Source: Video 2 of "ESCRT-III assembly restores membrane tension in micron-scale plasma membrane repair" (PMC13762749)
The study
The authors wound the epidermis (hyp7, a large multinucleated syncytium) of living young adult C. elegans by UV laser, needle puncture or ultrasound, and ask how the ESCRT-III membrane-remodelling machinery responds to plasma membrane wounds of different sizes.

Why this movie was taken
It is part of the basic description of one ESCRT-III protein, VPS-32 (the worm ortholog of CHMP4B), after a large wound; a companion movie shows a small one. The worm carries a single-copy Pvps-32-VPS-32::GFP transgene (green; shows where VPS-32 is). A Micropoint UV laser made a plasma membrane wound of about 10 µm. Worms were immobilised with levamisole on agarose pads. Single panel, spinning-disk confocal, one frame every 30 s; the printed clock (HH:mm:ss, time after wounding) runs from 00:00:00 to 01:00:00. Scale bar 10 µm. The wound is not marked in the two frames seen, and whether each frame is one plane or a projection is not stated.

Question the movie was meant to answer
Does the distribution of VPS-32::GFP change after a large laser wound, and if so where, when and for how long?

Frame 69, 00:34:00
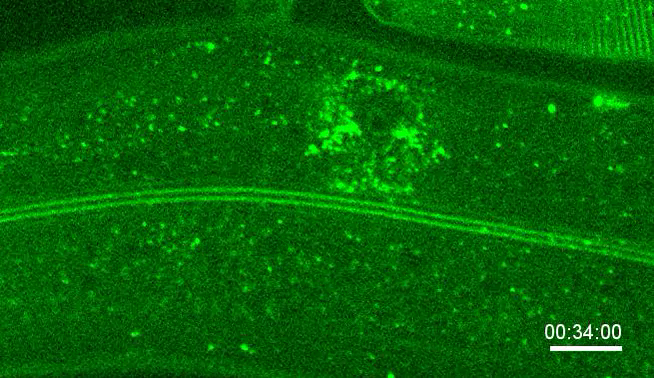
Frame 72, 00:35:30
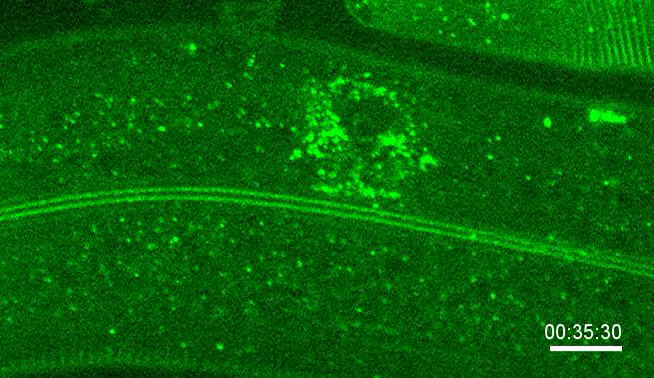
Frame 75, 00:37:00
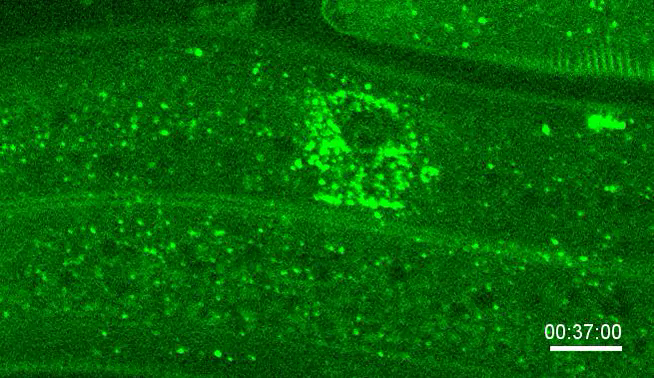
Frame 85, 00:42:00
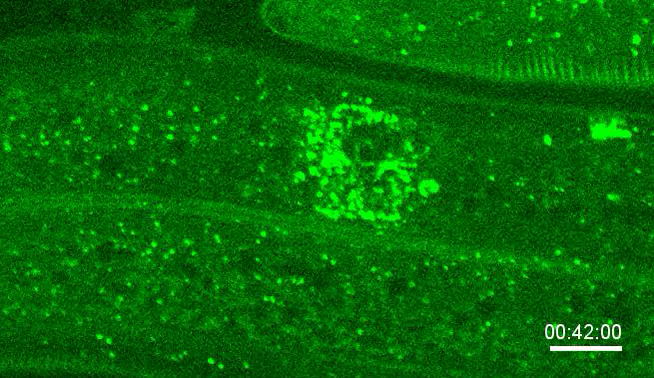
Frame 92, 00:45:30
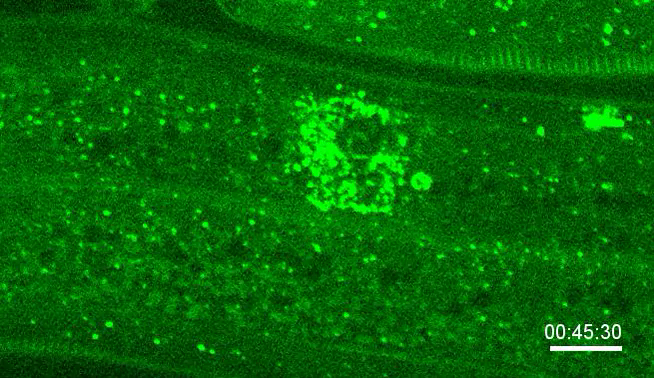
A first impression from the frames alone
A faint C-shaped or incomplete ring sits inside the VPS-32-poor centre. Frames: a weak curved outline, roughly 3.5-4 µm across when clearest, is hinted at from about 32:30-37:00. It is recognisable from about 41 min and persists to the end through slides and focus changes, keeping its place relative to the strand. Notes call it an organelle, vacuole or fold. Inference: it could instead be the leading edge of new or resealing membrane, a plug inside the wound, or VPS-32 on an inner lip nested within the collar. Its long persistence makes noise unlikely.

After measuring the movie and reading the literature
Thin C-shaped repair-protein line inside one wound
In one worm, a thin C-shaped line of a membrane-repair protein about 3 micrometres across appears around the spot the laser hit and keeps nearly the same size while a thick outer collar of the same protein closes in, but what the line is made of has not been tested.

The cause of this structure is untested: the movie has no membrane marker, no z-stack and no scar control, and 0 of 5 other movies opened repeat it. What follows concerns one wound in one animal.

After laser wounding, VPS-32 gathers in a granular collar. Inside the dark middle a thin C-shaped line is real. Wound-registered averages show it, and a matched filter beats its own rotations marginally at 20-26 min and clearly from about 27 min. Single frames show it from about frame 79.

The line is about 3 µm across and does not shrink: the profile peak goes from 10-11 to 12 px between frames 42 and 111. The ridge measure agrees but had no null and a search range centred on that value. The collar's upper edge meanwhile moves from 6.4 to 3.9 µm radius by frame 90. So a closing membrane front is contradicted here. The apparent opening of the C lies where a bright collar strand runs and may be masking. The line follows the rim of a core that was bright soon after wounding and dark by about 9-10 min, which fits a laser scar, an inference.

My preferred reading, at about 40%, is VPS-32 on a stationary membrane lip or fold. A curved strand positive for both VPS-32 and membrane marker in the FRAP movie is a loose analogue. Several results go against it. Contrast rises most at frames 67-83, around the time a neighbouring line blurs, then stays flat while the collar keeps brightening, so focus may explain part of the rise. Arc and collar follow similar slow trends (0.96), but detrended correlation is -0.04. The one comparable laser wound has a membrane-poor hole of 5.4-6.2 µm with no inner arc. A VPS-32-coated vacuole is the main rival, since a hollow VPS-32 body sits just outside the collar. Scar or plug material remains possible: a faint shoulder at the same radius precedes clear detection, and a needle wound has a faint static outline in its gap.

The source paper reports the collar and, at needle wounds, linear, spiral-like, arc- and ring-shaped VPS-32. The authors concede a continuous closed ring is not resolved. The passages read mention no arc inside the core, but no figure could be viewed. What is left as new is small: a non-shrinking C inside one laser wound. A membrane marker with z would decide.

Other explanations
1. VPS-32-coated vacuole or swollen endosome in the core (about 25%). For: a hollow VPS-32 body just right of the collar in this movie; round dark holes in V10; constant size; the opening may be only masking, which would make it a closed ring. Against: it sits exactly on the laser spot.
2. Fixed structure, at another depth, brought into view by focus change (about 15%). For: contrast rises most when the neighbouring double line blurs, then is flat. Against: already detected in 27-36 min averages, while that line is mostly sharp.
3. Autofluorescent scar, cuticle crater or plug (about 15%). For: laser wounds give an immediate autofluorescent scar (PMC7043892); the early bright core fits one; the early shoulder at the same radius; WGA-positive material at needle wounds (margin in the paper, centre in the authors' reply); V7 outline. Against: a scar should not brighten late, unless focus changes.
4. Nucleus or other pre-existing organelle (about 5%). Frame 1 was not registered to the wound, so this was not tested.
5. Noise or compression: not supported, given persistence and the rotation null.

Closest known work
Nearest opened: PMC13762749 (source). Same protein, tissue and, for Video 2, the same movie; it reports the collar and, at needle wounds, linear, spiral-like, arc- and ring-shaped VPS-32. Left as new: only that a non-shrinking C lies inside the core of one laser wound, subject to the unseen figures.
PMC7043892 (opened, passages only): immediate autofluorescent scar and later actin ring at laser wounds in the same epidermis; could explain the early bright core.
PMC10176212 (opened, passages only): Golgi-derived patch and PH::GFP eventually covering needle wounds; no inner C in the passages read.
PMC7855202, PMC10964951, PMC7260177: abstract openings only, not opened.

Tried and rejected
First registration failed on an unsupported argument. First tracking lost the wound at the stage jump at frame 106; redone. Automatic core finding jumped (core x = 71-72) in windows 91-97, 112-118 and the last; those profiles are not used. Collar-edge values at frames 100-120 hit the search limit. In V6 the GFP hole area depends on collar brightness; only the red hole is used. The claim that the opening is a real fixed gap was dropped because the strand lies there. A seam-sharpness measure was computed but not printed, so focus was judged by eye only. The search for ESCRT puncta waves was refused for lack of calls.

